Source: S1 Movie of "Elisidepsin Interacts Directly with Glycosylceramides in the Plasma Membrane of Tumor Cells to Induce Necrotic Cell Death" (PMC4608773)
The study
The authors examine how elisidepsin (Irvalec, PM02734), a synthetic cyclodepsipeptide, acts on cultured tumour cells, and what in the cells determines their response to it.

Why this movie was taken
It compares two human colorectal carcinoma lines during exposure to 10 µM elisidepsin for 5 min. Top row: parental HCT-116. Bottom row: HCT-116-Irv, a line derived from HCT-116 by 18 months of stepwise selection in increasing elisidepsin concentrations. Left panels: phase contrast, showing cell shape. Right panels: red fluorescence of propidium iodide (PI), present in the medium; PI is kept out by an intact plasma membrane and stains nuclei when the membrane is permeabilized. The printed clock (min:s) runs from 00:00 to 05:00 over 61 frames, about 5 s apart if evenly spaced. Whether 00:00 is the exact moment of drug addition is not stated. No scale is given.

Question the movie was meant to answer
Do cell shape and PI staining change during exposure to elisidepsin, when, and does this differ between the two lines?

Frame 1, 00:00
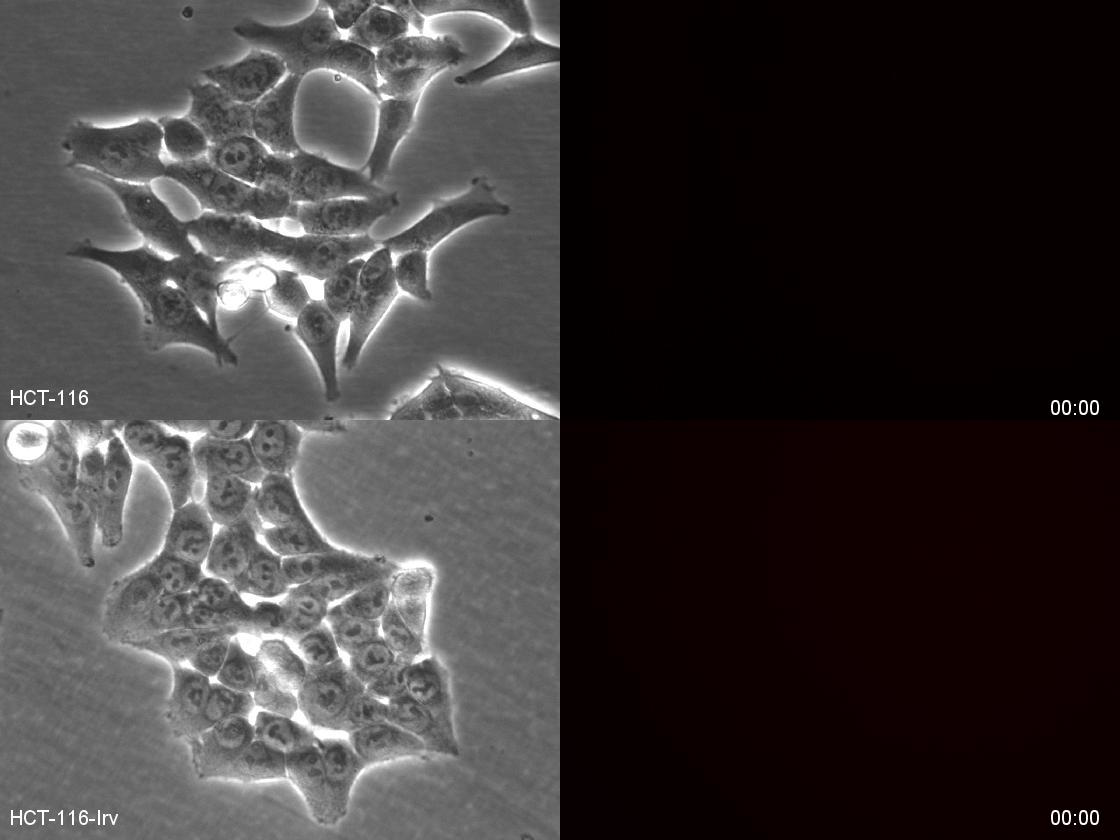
Two related colorectal carcinoma lines are being tested for how well their plasma membranes hold up against elisidepsin, and at 00:00 both are still sealed. A living cell's lipid bilayer keeps out the charged dye PI and, with ion pumps working against leaks, holds the ion gradients that set cell volume. Work on this compound class points to the membrane itself as the site of action, with the peptide inserting into the bilayer; if so, permeabilization could be quick, letting PI reach nucleic acids and water follow ions into the cell. The resistant line, selected over 18 months, asks whether cells can change so that this step fails.

No nucleus in either line has taken up PI; the faint, even glow in the HCT-116-Irv panel is background. Parental cells adhere flat, many stretched into spindles with tapering protrusions, in a loosely joined colony. HCT-116-Irv cells pack into a tighter, more polygonal sheet, with distinct nuclei and nucleoli. That difference may reflect selection, or just local density in one field each. The few rounded, phase-bright cells also exclude PI, so they are probably mitotic or weakly attached rather than lysed. If drug is already present, it has not yet caused detectable permeabilization.

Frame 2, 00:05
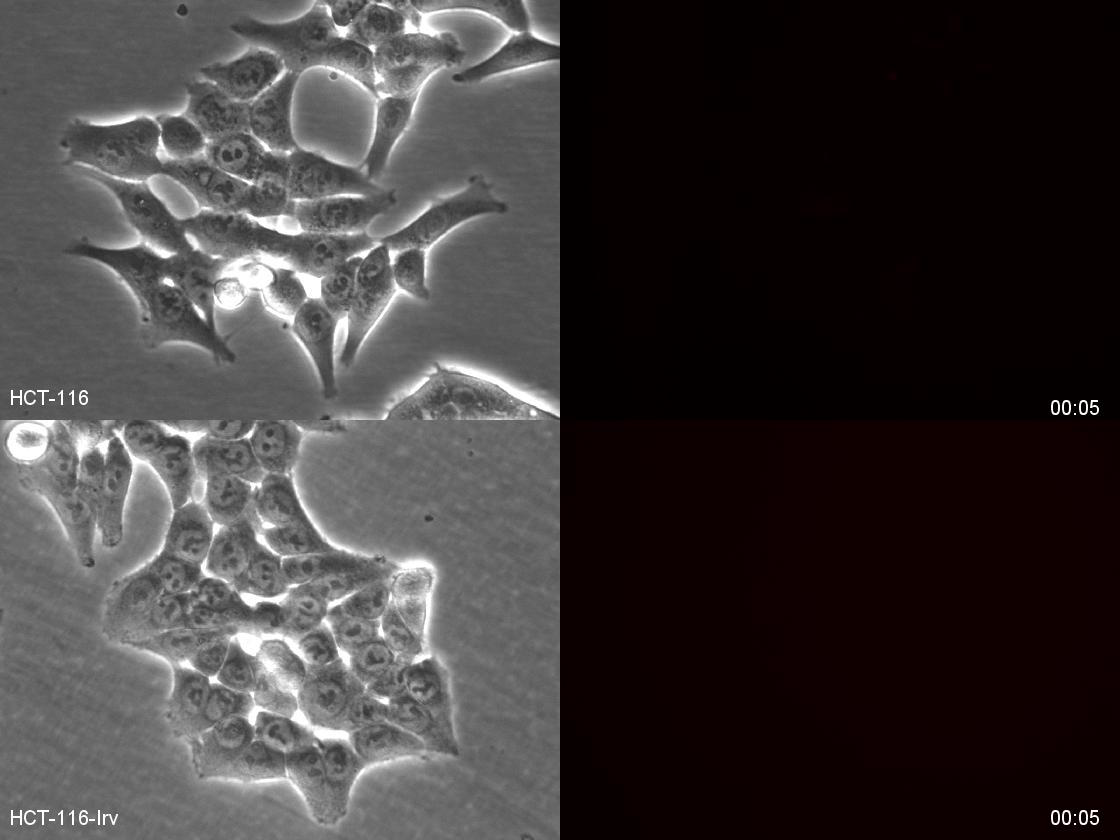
The parental membranes may be starting to leak, while HCT-116-Irv shows no response. In several HCT-116 cells the nuclear outline, chromatin texture and nucleoli look different from 5 s ago, and the cytoplasm looks a little grainier. Ions and water crossing a newly leaky membrane could change the refractive index of cytoplasm relative to nucleus within seconds. But a small free particle in a cell-free gap changes its contrast in the same step and the field shifts, so a refocus explains at least part of this. A better candidate is a cell in the upper-right group, whose free tip now bulges into a soft, low dome. That may be the cell edge beginning to lift or swell.

PI is at the limit of detection: a few very faint patches lie over the upper-right group, a central cell and one cell near the lower edge, which would fit the first dye molecules binding nucleic acid, but they could be noise until they grow. Parental cells otherwise keep their spindle shapes and contacts, with no rounded blebs or detachment yet. HCT-116-Irv cells keep their shape and nuclear detail and still exclude PI.

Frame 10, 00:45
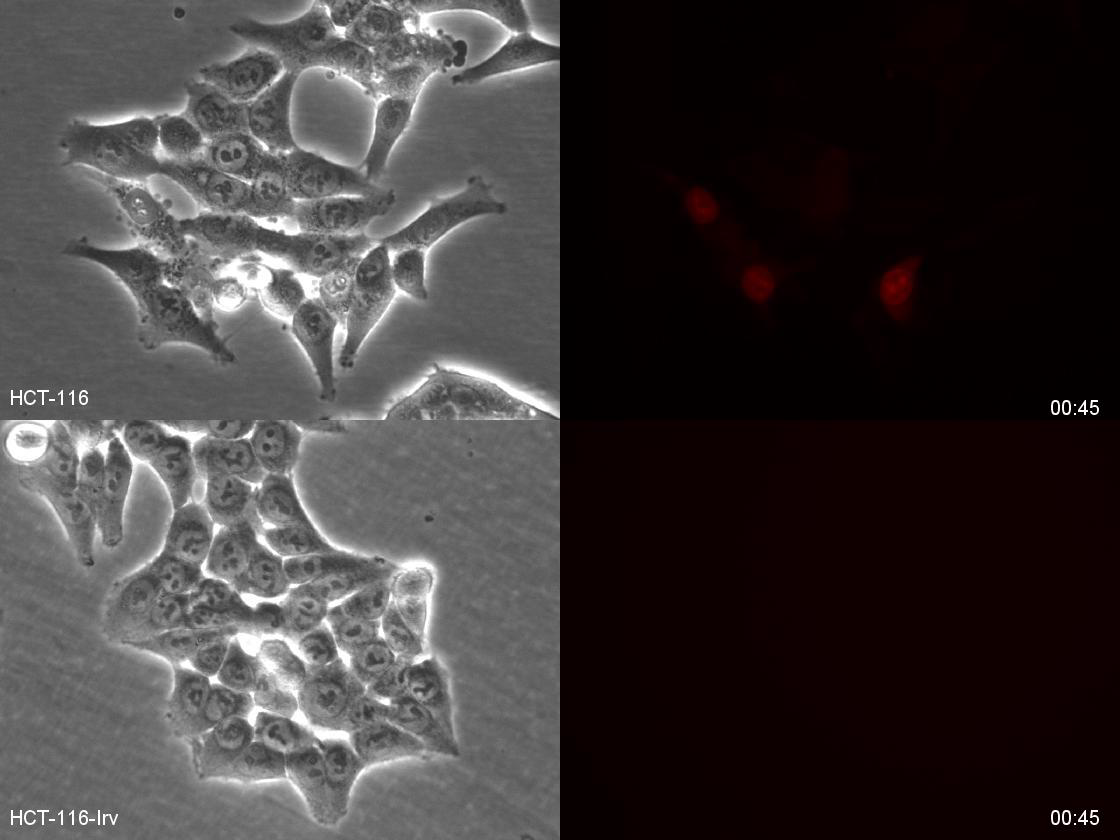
Some parental membranes have now failed: three HCT-116 cells near the left and lower colony edges have let PI in. The dye first glows weakly through the cell bodies at about 00:15-00:20, then concentrates in nuclei by 00:30-00:40, as expected if it crosses the plasma membrane, spreads through cytoplasm and accumulates on nucleic acid. This strengthens the reading of the faint 00:05 patches as early entry, at least over the cell that is now brightest.

The same cells lose their dark, smooth cytoplasm, turn pale and granular, and their nucleoli become bright. Water entry, protein loss or both probably dilute the cytoplasm. Dark blebs swell beside the left spindle cell and at the free tip of the upper-right cell, where they round up by about 00:15 with barely any PI, then grow until two touch. There, ion and water leak may precede substantial dye entry, lifting membrane off the cortex.

Other cells lag. A very weak, diffuse glow lies over the central pair and the upper-right group but no nucleus stands out, and the dark lower-left neighbours still exclude PI, so sensitivity or local exposure varies from cell to cell. HCT-116-Irv cells show neither change.

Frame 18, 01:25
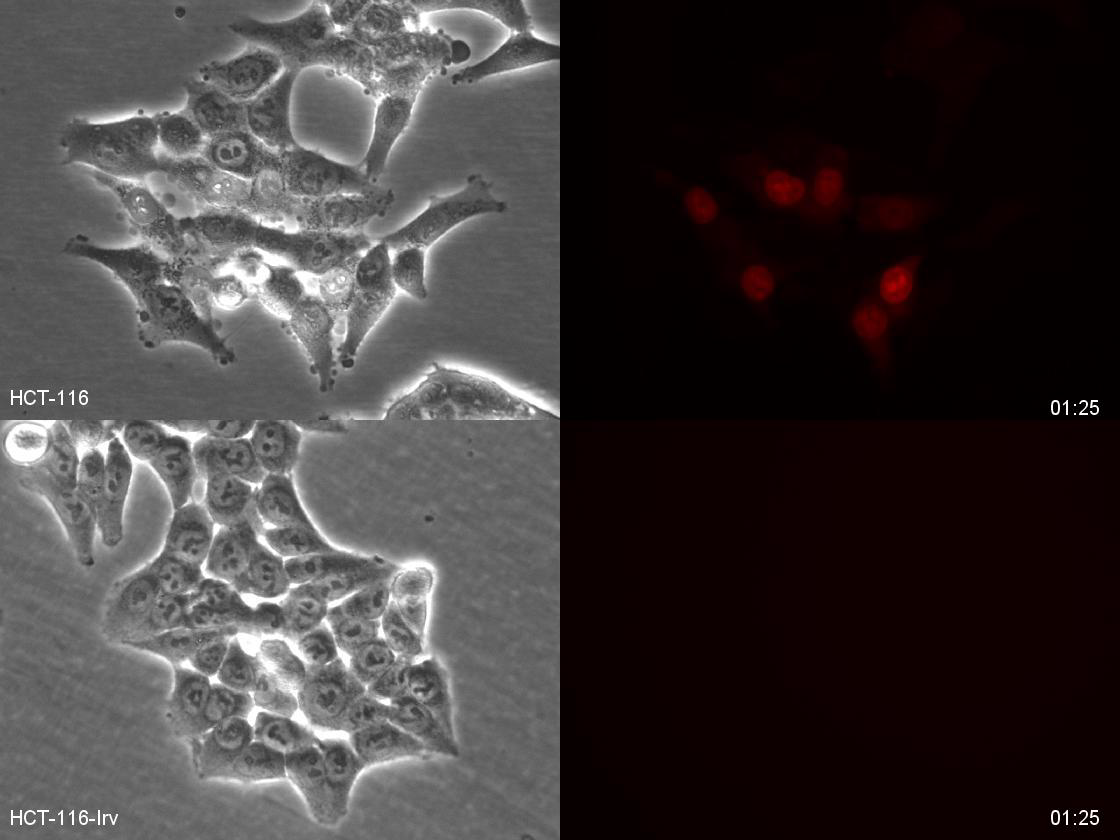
Permeabilization is spreading through the parental colony cell by cell: four more HCT-116 cells have admitted PI, making at least seven. Two neighbours in the colony centre and a spindle cell at the lower edge glow throughout their bodies by 01:00-01:10, then have stained nuclei by 01:20; another central cell follows. This repeated order, taking some 15-20 s, fits dye leaking in and then being captured by nuclear DNA and probably RNA. The first two nuclei on the left brighten little further, perhaps nearing a balance of entry and binding.

The central pair turn pale, with bright nucleoli, as their contents probably dilute or escape. All keep their footprints, so adhesion and cytoskeleton outlast the membrane barrier. Elsewhere, blebs enlarge on cells still excluding PI, including the dark spindle cell at lower left, supporting ion and water leak before dye entry.

HCT-116-Irv cells remain sealed, dark and bleb-free.

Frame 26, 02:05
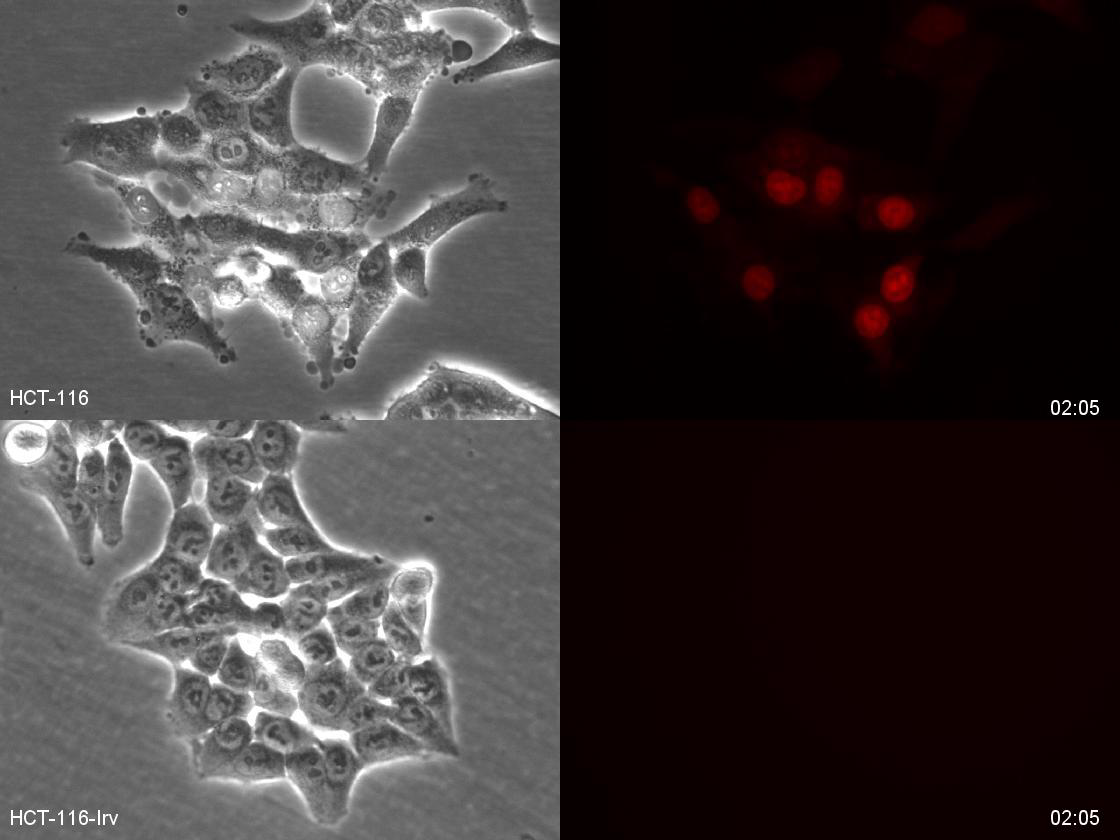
Membrane failure is going to completion in cells already leaking, and more parental cells are beginning to leak, at different rates. In the right-hand central HCT-116 cell, PI moves from a diffuse body glow to a bright nucleus by about 01:40-01:45, as its cytoplasm and nucleus turn pale in phase contrast. Dye entry and optical thinning so close together suggest leaks that soon pass more than ions, with soluble contents probably diluted or escaping. The lower spindle cell's nucleus also sharpens.

Other cells leak more slowly: an upper-colony cell, faint at 01:25, has only a dim nucleus 40 s later, and weak glow strengthens in the cell above the central pair, an upper-left cell and the right-hand spindle cell. They may have fewer or smaller lesions, or better repair.

A smooth, pale bleb becomes more distinct beside the left stained cell, probably membrane inflated by watery fluid. The earliest stained nuclei have plateaued. HCT-116-Irv cells remain sealed. Their only change is a narrow cleft slowly opening between neighbours in one group, probably ordinary cell movement or mild retraction.

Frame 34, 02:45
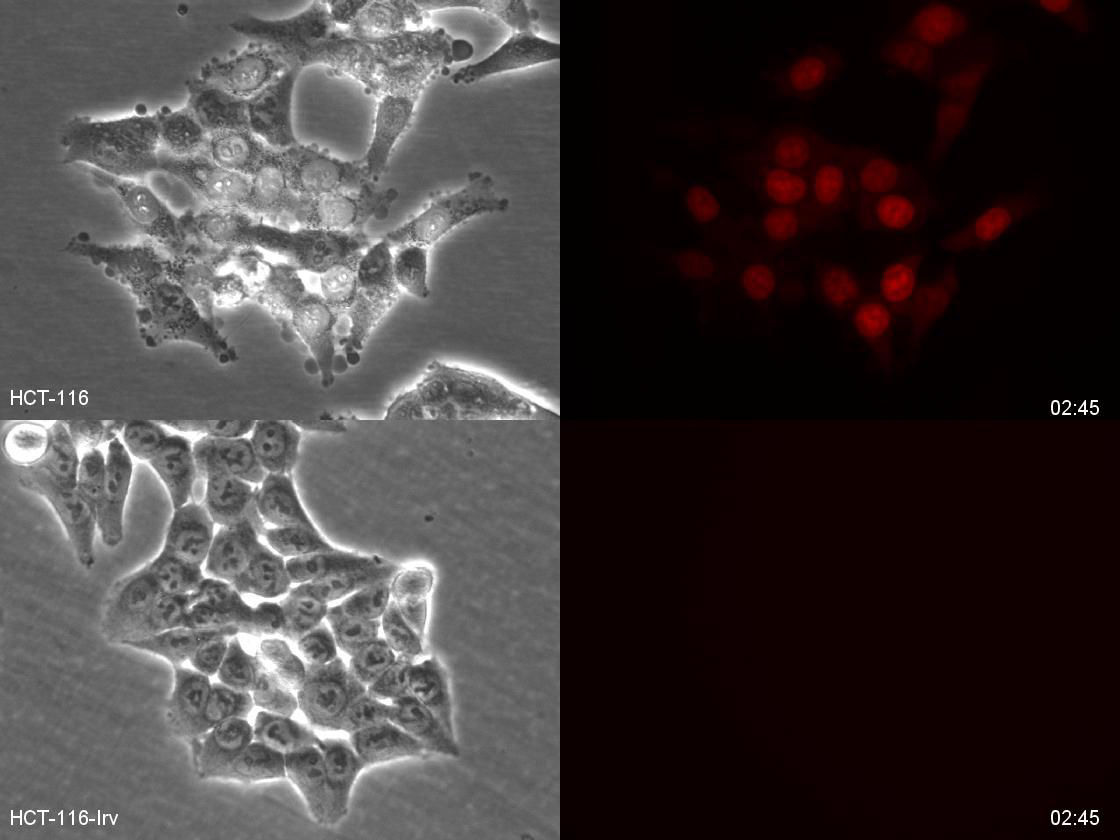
Membrane failure now accelerates across the parental colony: PI-stained HCT-116 nuclei rise from seven clear ones to about fifteen in 40 s, while several other cells glow weakly. The right-hand spindle cell, faint at 02:05, fills with diffuse dye by 02:20 and has a bright nucleus by about 02:30, as its cytoplasm turns pale and its nuclear outline sharpens. The upper-left cell and the one above the central pair also progress to stained nuclei. Their slow leak was therefore a delay rather than lasting protection; any repair was not enough. Lesions probably accumulate until leakage rises steeply, though local drug exposure could also set the timing.

Weak PI now appears over one of the blebbed, dark lower-left cells, further evidence that blebbing can precede dye entry. Its lower neighbour, the long central cell and several upper-left cells still largely exclude PI. Permeabilized cells remain spread and attached. HCT-116-Irv cells keep their shape and stay sealed.

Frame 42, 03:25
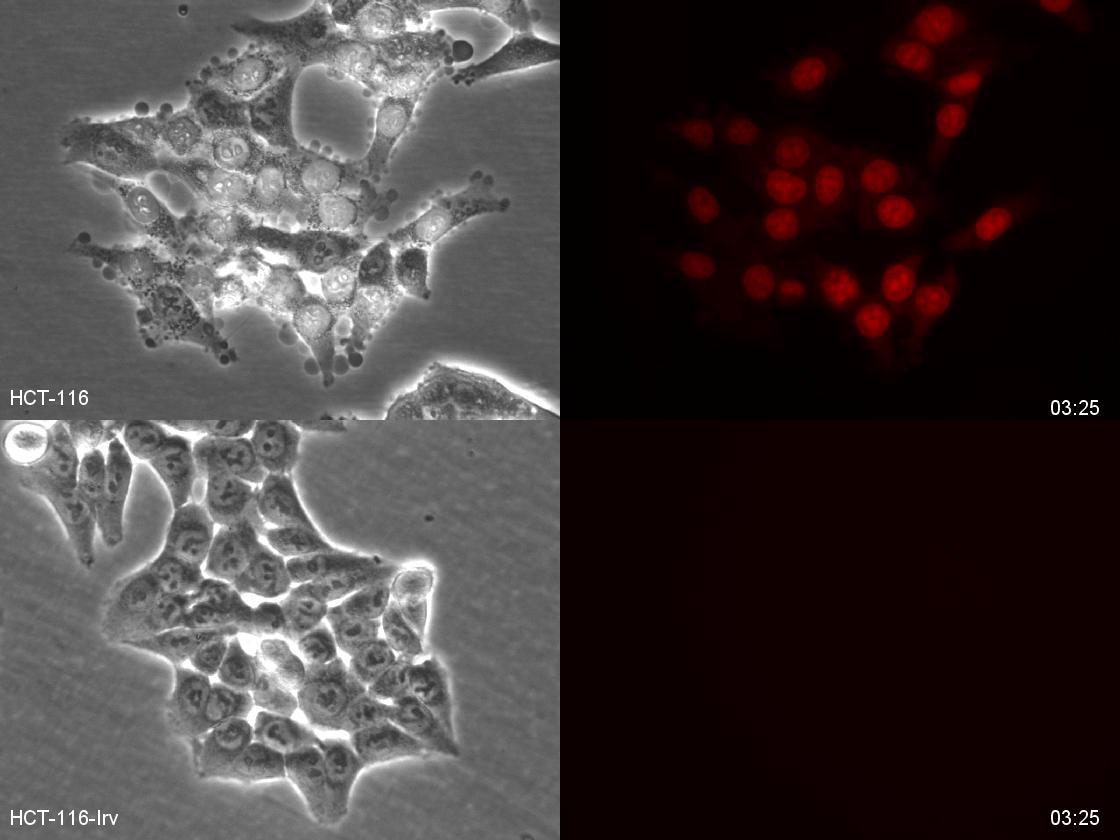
Parental membranes keep failing at about the same pace: clearly PI-stained HCT-116 nuclei rise from about fifteen to about twenty-three in 40 s, so the earlier acceleration has become a steady spread. Most cells glowing weakly at 02:45 progress. In the upper-right group, diffuse dye becomes nuclear in three cells by about 03:00-03:05 as the cytoplasm turns pale; the cell at the lower-right edge of the main colony follows by about 03:10. A faint leak has usually ended in dye entry, which argues against effective repair. The exception is the cell in that upper-right group with the largest dark bleb: it stays only faintly and diffusely stained, though its bleb formed within the first minute.

The upper blebbed lower-left cell now has a stained nucleus and paler cytoplasm, confirming there that blebbing came first. Two upper-left cells begin to stain by 03:05-03:10. One of the rounded, phase-bright cells gains compact, bright PI between about 03:00 and 03:25, so rounding gave it no lasting protection.

The long central cell, the dark pair to its right and the separate lower-right group still exclude PI, perhaps through lower drug binding or exposure. HCT-116-Irv remains sealed and bleb-free.

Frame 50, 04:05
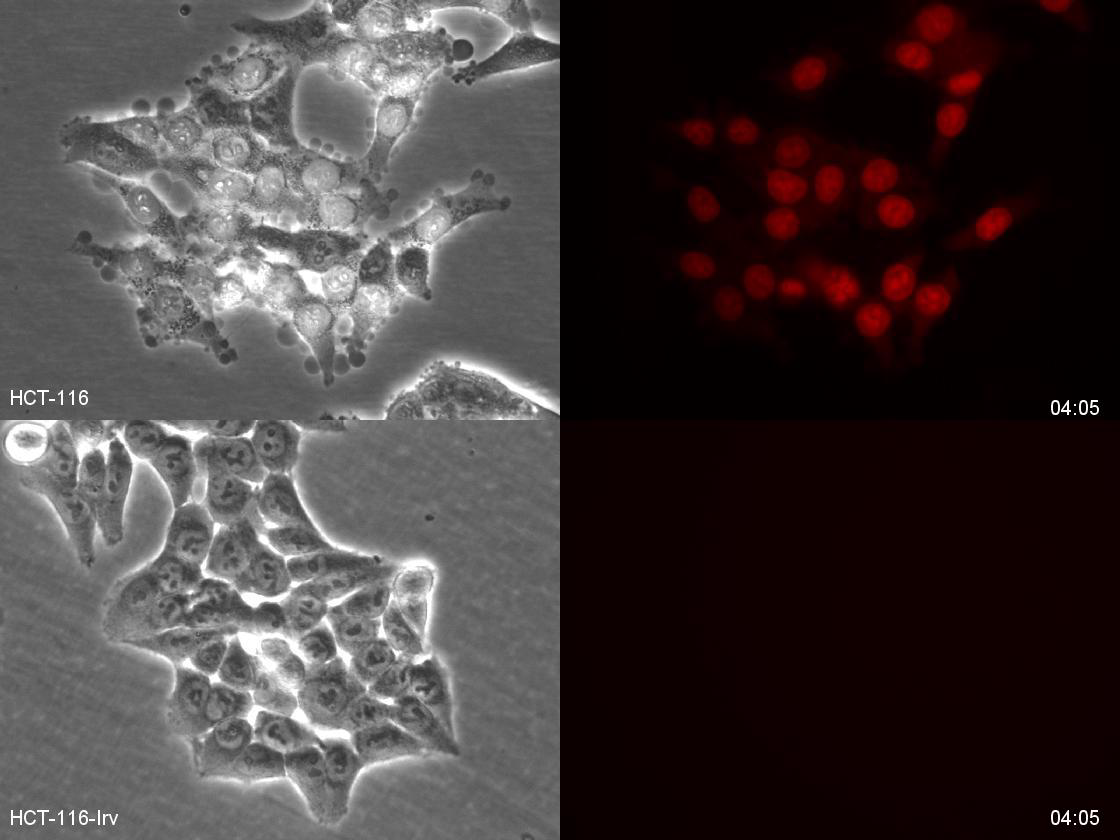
The spread of membrane failure slows because most of the parental colony is already permeable: only about one or two more HCT-116 nuclei become clearly stained in 40 s. The lower blebbed lower-left cell finally admits PI, with a dim nucleus emerging by about 03:40-03:45 as its grainy cytoplasm pales and its nuclear outline clears. It had carried blebs long before this, so blebbing preceded dye entry in both cells of this pair, here by a long delay.

The two upper-left nuclei sharpen, and by about 03:45 PI also spreads as a blurred glow over the second rounded, phase-bright cell. In the upper-right group the cell with the large dark bleb gains diffuse PI and turns pale. Earlier nuclei stay near their plateau. Blebs swell further at the upper-left edge, so water is probably still entering there.

The long central cell, the dark pair beside it and the separate lower-right group keep excluding PI; blebs along that group's edge suggest that it is not wholly unaffected. In HCT-116-Irv, a rounded central cell changes outline but stays PI-negative; the spread cells remain sealed and bleb-free.

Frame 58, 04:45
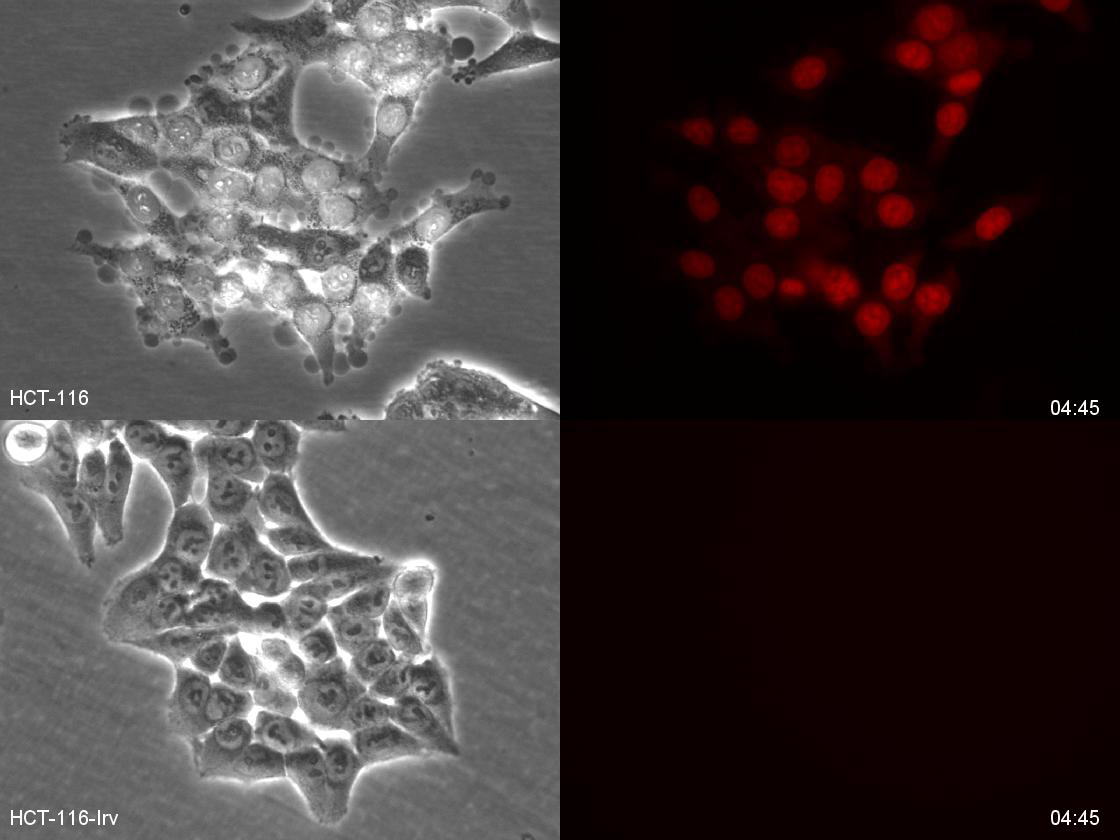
Permeabilization is now mostly finishing in HCT-116 cells that were already leaking, with little recruitment of new ones. In the upper-right group, the cell with the large dark bleb glows more strongly by 04:20, then resolves into a stained nucleus by about 04:30-04:40 as its nuclear region pales, repeating the sequence of dye entry followed by nucleic-acid binding. Its blebs had rounded up by 00:15, so here membrane bulging preceded a stained nucleus by about 4 min. Faint PI also reaches that bleb, whose lumen is therefore probably still continuous with the cytoplasm. The lower blebbed lower-left nucleus also brightens while its cytoplasm clears around remaining dark granules, so its late breach is continuing rather than resealing. Most other stained nuclei hold steady.

A new weak, diffuse glow rises from about 04:35 over the inner end of the long central cell. The rest of that cell, the dark pair beside it, some dark cells at the upper left and the lower-right group still exclude PI. Several sit against permeabilized neighbours, so distance from the drug alone poorly explains their delay; differences in membrane composition or drug binding are plausible. Some have blebs or grainy cytoplasm, so intact dye exclusion need not mean they are unharmed.

HCT-116-Irv cells remain dark, bleb-free and sealed.

